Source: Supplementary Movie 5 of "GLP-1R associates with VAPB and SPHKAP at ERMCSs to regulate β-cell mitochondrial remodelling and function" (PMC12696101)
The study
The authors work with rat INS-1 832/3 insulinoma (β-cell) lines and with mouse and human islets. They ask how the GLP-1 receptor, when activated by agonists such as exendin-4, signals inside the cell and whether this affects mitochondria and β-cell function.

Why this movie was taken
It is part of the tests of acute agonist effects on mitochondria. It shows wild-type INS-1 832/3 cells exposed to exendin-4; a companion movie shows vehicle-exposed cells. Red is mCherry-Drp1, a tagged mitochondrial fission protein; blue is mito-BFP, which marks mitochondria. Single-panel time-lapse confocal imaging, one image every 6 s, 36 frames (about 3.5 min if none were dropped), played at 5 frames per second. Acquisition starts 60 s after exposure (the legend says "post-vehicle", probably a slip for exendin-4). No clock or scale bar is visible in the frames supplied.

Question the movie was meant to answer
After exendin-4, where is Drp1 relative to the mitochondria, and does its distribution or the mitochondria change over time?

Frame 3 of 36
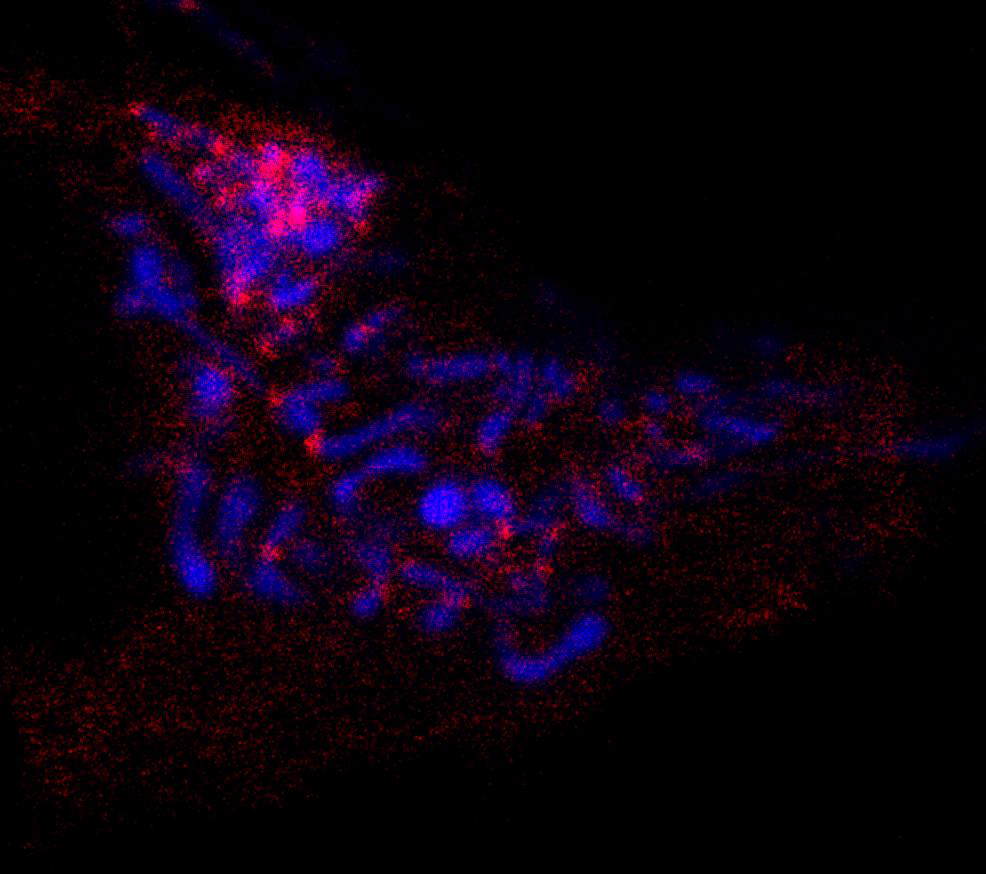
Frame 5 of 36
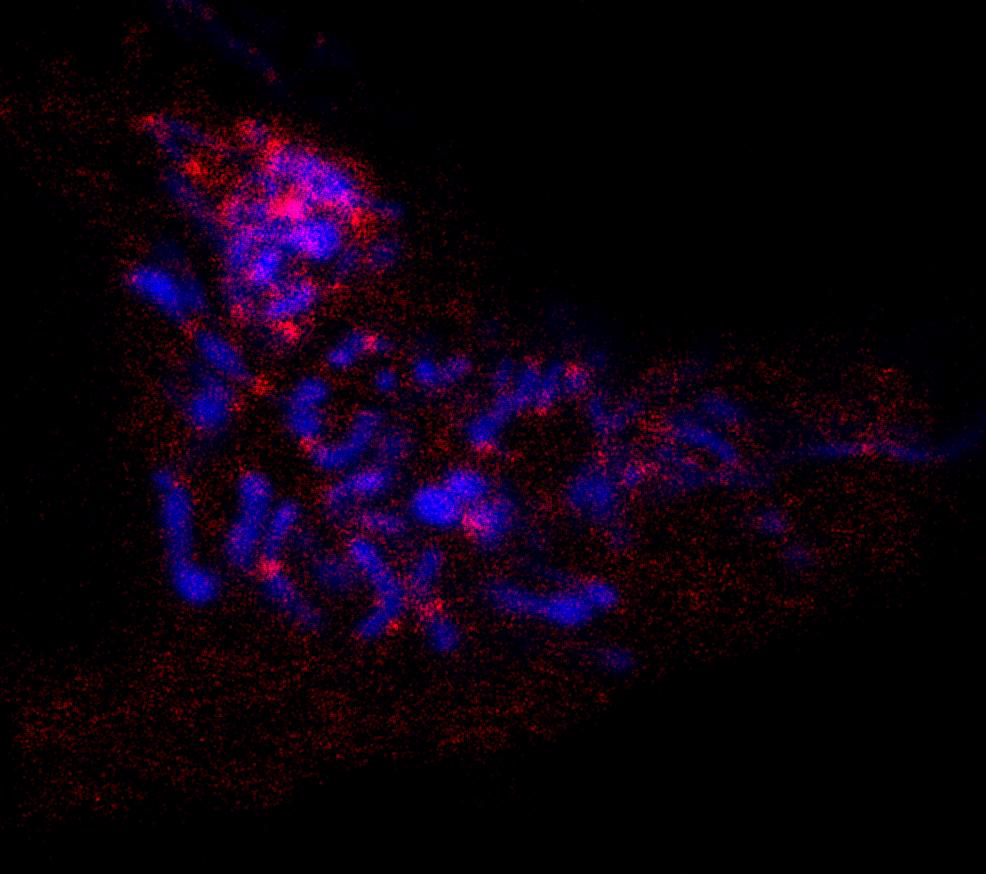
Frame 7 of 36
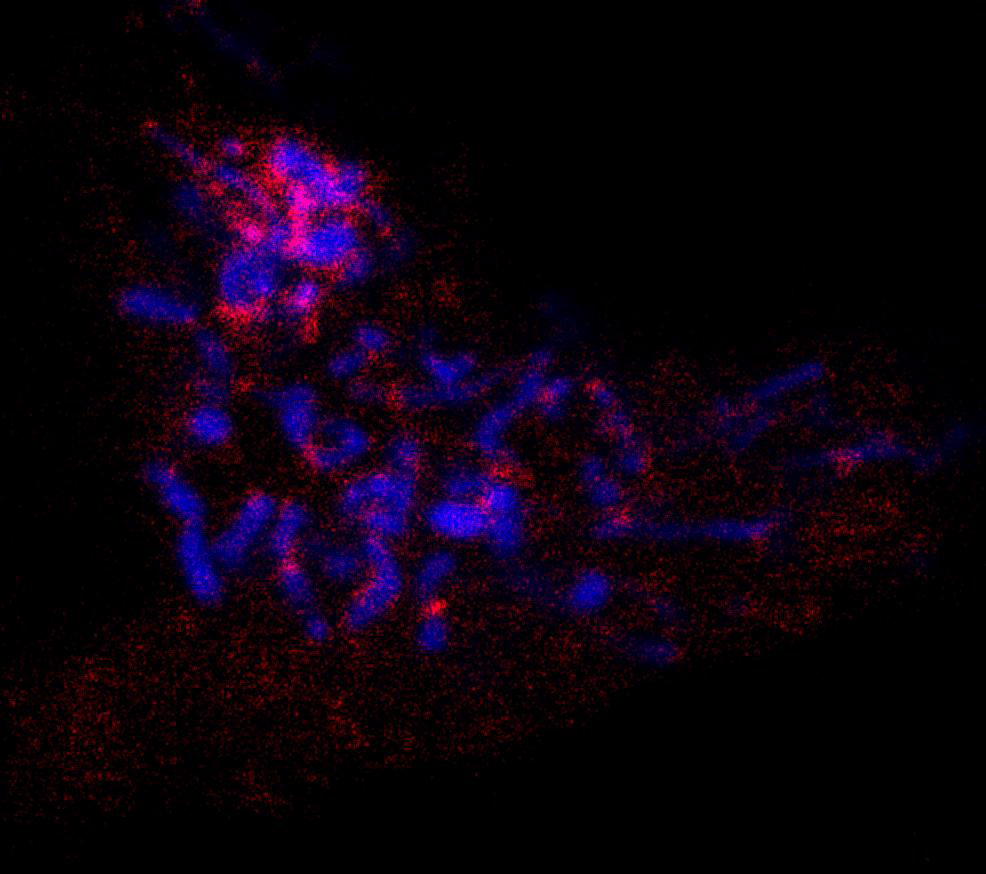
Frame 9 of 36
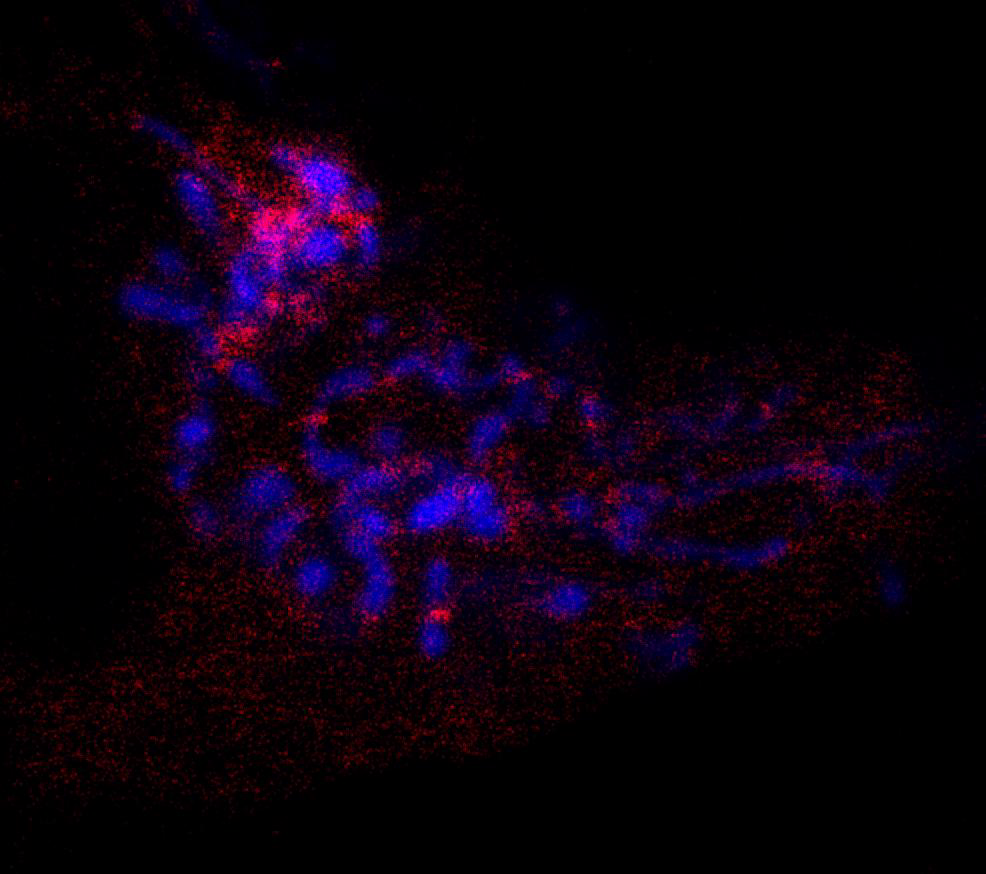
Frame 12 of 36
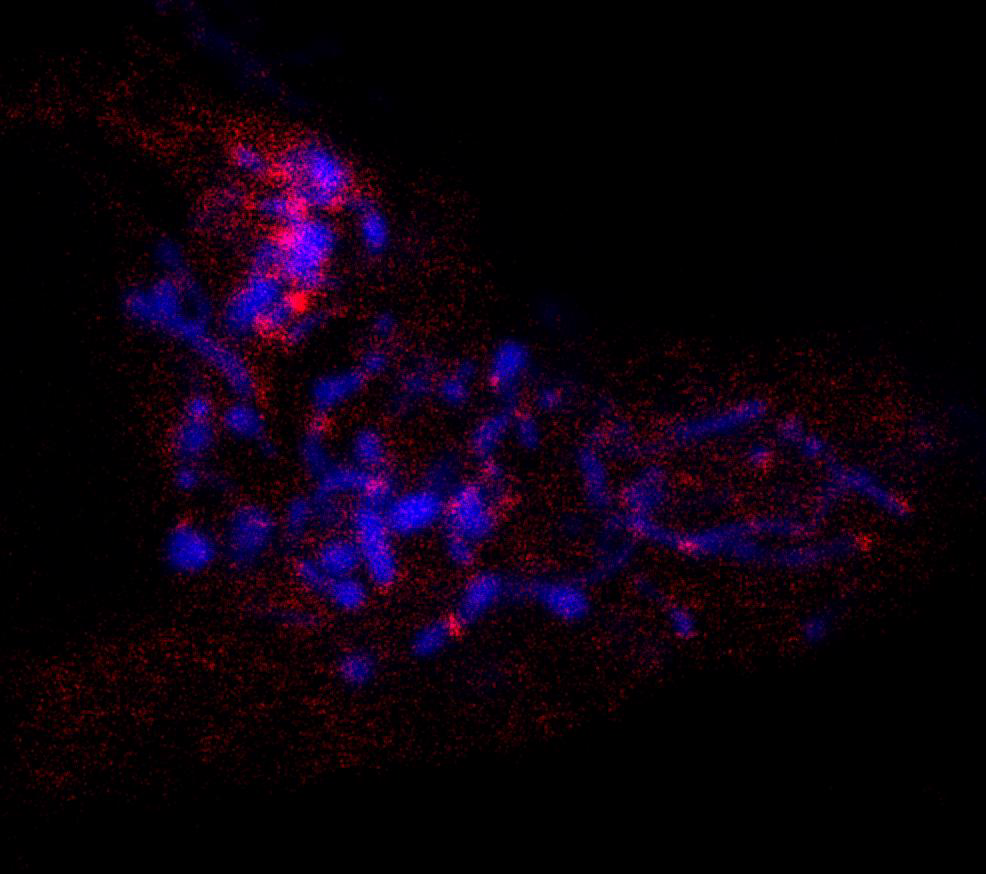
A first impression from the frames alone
The longest-lived Drp1 foci behave like fixed sites that mitochondria reshape around. Seen: the central focus stays within about a tubule width or two from frame 19 to about frame 29, then drifts slowly. Meanwhile rods, spheres and chains next to it change partners nearly every 6 s. The junction focus also wanders only slowly from frame 3 to 24 while its partners curl, open, pivot and thin. The notes treat these as assemblies riding on mitochondria. Little focus motion amid fast mitochondrial motion suggests anchoring elsewhere. Known from other cells: Drp1 can sit on ER, actin-rich sites and peroxisomes as well as on mitochondria. Inference: these foci may be pre-set platforms that successive mitochondria visit. Identity across 6 s gaps is assumed, and positions were read by eye.

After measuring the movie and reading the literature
Drp1 spots are not fixed; most stay mitochondrial
In one filmed cell, of the two longest-lasting spots of the fission protein Drp1, one kept to a moving pinch between two mitochondrial pieces and the other held still for about a minute before shifting, while Drp1 spots overall moved about as far as the mitochondria.

Drp1 gathers in spots where mitochondria are pinched. The first reader saw two spots that seemed to stay while mitochondria changed around them, and suggested fixed platforms that mitochondria visit. What cannot be tested comes first: the movie has no ER, actin or peroxisome marker, 6 s gaps leave identity assumed, and the vehicle movie holds no bright Drp1 track beyond 6 frames.

The spots are real and well localised. The junction spot, frames 3-25, is not fixed: its path is 286 px, over a range of 72 x 56 px, where a tubule is about 25 px wide. It lies at a blue minimum between two brighter arms in 22 of 23 frames, against 13.5 for random points of matched brightness. At its own places 3-8 frames away the count drops to 65-77%. The waist therefore travels with the spot. That the two arms are one continuous mitochondrion is inferred.

The central spot fits the description better. In frames 19-28 its Rg is 0.14 um, below all 11 mitochondrial windows; of two adjacent blobs, one is as still over 7 frames and one is not. It shows no waist of its own: 14 of 18 frames, no better than its places at other times. It later leaves and caps one rod's end. A brief hold of this one spot remains possible.

Across the cell outside the dense cluster, 196 of 209 bright detections lie within 0.25 um of a mitochondrion. The same places 3, 6 and 10 frames away have one in 78, 72 and 65%. Fixed platforms should not keep their mitochondria better than their places do. Foci also step as far as mitochondrial blobs (median 0.183 vs 0.177 um), with a weak but real correlation to the nearest blob (r=0.20, p=0.007), equal to that between neighbouring blobs.

Against my reading: blue-pattern matching favoured staying put for both tracks, and the junction's vertical steps do not follow local flow. Nine of 39 steps are 20 px or more, so spots may have been swapped. Leakage of blue into red was not tested.

The paper shows these spots with arrows (Fig. 5g, Supplementary Fig. 8c) and reports recruitment only. Stable Drp1 puncta that do not divide mitochondria are known from U2OS cells (PMC4755738).

Seen: persistent spots, one quiet for a minute, most near mitochondria. Untested: what holds them. Independent platforms are not supported.

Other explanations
1. Fixed platforms visited by successive mitochondria: about 7% in general. For: central focus quiet for 10 frames while shapes change; mitochondria are also near its places 5 frames away (94%), so the contact test cannot decide for it. Against: both foci move on; foci keep to mitochondria better than their places do; population motion equals mitochondrial motion. Labels absent.
2. Transient hold of the central focus and its adjoining mitochondrion, for example at an ER contact: about 25% for that one focus. For: one adjacent blob equally still (7 frames), with step correlations of 0.41 and 0.56 with two adjacent blobs (10 and 6 steps only). Against: one of the two blobs is not still; no marker.
3. Several foci joined into one track: about 35% for at least one swap per track. For: 9 of 39 steps are 20 px or more; automatic linking splits the junction track into frames 1-10 and 16-25. Against: the median distance to the nearest other bright focus is 92 px. If true, 'long-lived' fails too.
4. Drift or noise: cannot create the result. Apparent drift is several px per frame at most and mixed with shape change; drift moves both channels together and could add to the weak step correlation.
5. Blue leaking into red: could inflate contact with mitochondria (not tested directly). Against: the junction focus is red where blue is lowest.
6. Tag or overexpression stabilising the foci: untested. Shown for GFP (PMC7479153), not by me for mCherry.

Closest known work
PMC4755738 (Ji 2015; opened passages) is nearest. GFP-Drp1 with mito-BFP in U2OS: stable puncta that do not divide mitochondria, a 'stationary Drp1 punctum on a motile mitochondrion', non-productive puncta at constricted sites, mean lifetime 64 s (SD 113) for bright puncta. Same: long-lived foci on mitochondria. Differs: cell type, tag, no agonist. Left as new: only that such foci also occur in one exendin-4-treated INS-1 cell.
PMC13364638 (opened passages): DRP1 oligomers scan and stall at preconstricted sites; U2OS, 112 ms SIM, fission follows.
PMC12215465 (opened passages): stable Dnm1 constrictions without fission, yeast.
PMC7479153 (opened passages): GFP-tagged Drp1 makes disassembly-refractory puncta.
PMC11245118 (opened passages): ER-associated actin and DRP1-mCherry at each mitochondrial fission site; supports the anchoring idea in general but does not track persistent foci in those passages.

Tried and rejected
Automatic tracking from the seeds lost the junction focus at the 7-8 step, so tracks were seeded by eye and refined to the local peak. Patch matching in fixed versus focus-centred frames favoured staying put for both tracks and was undecided for the population; large patches hold several mitochondria, so I do not lean on it but report it. The first waist count lacked a null and its arm search is biased toward finding arms; matched-blue and time-shift nulls were added: they support the junction and fail for the central focus (a first attempt printed nothing). The dense cluster was excluded as unresolvable.

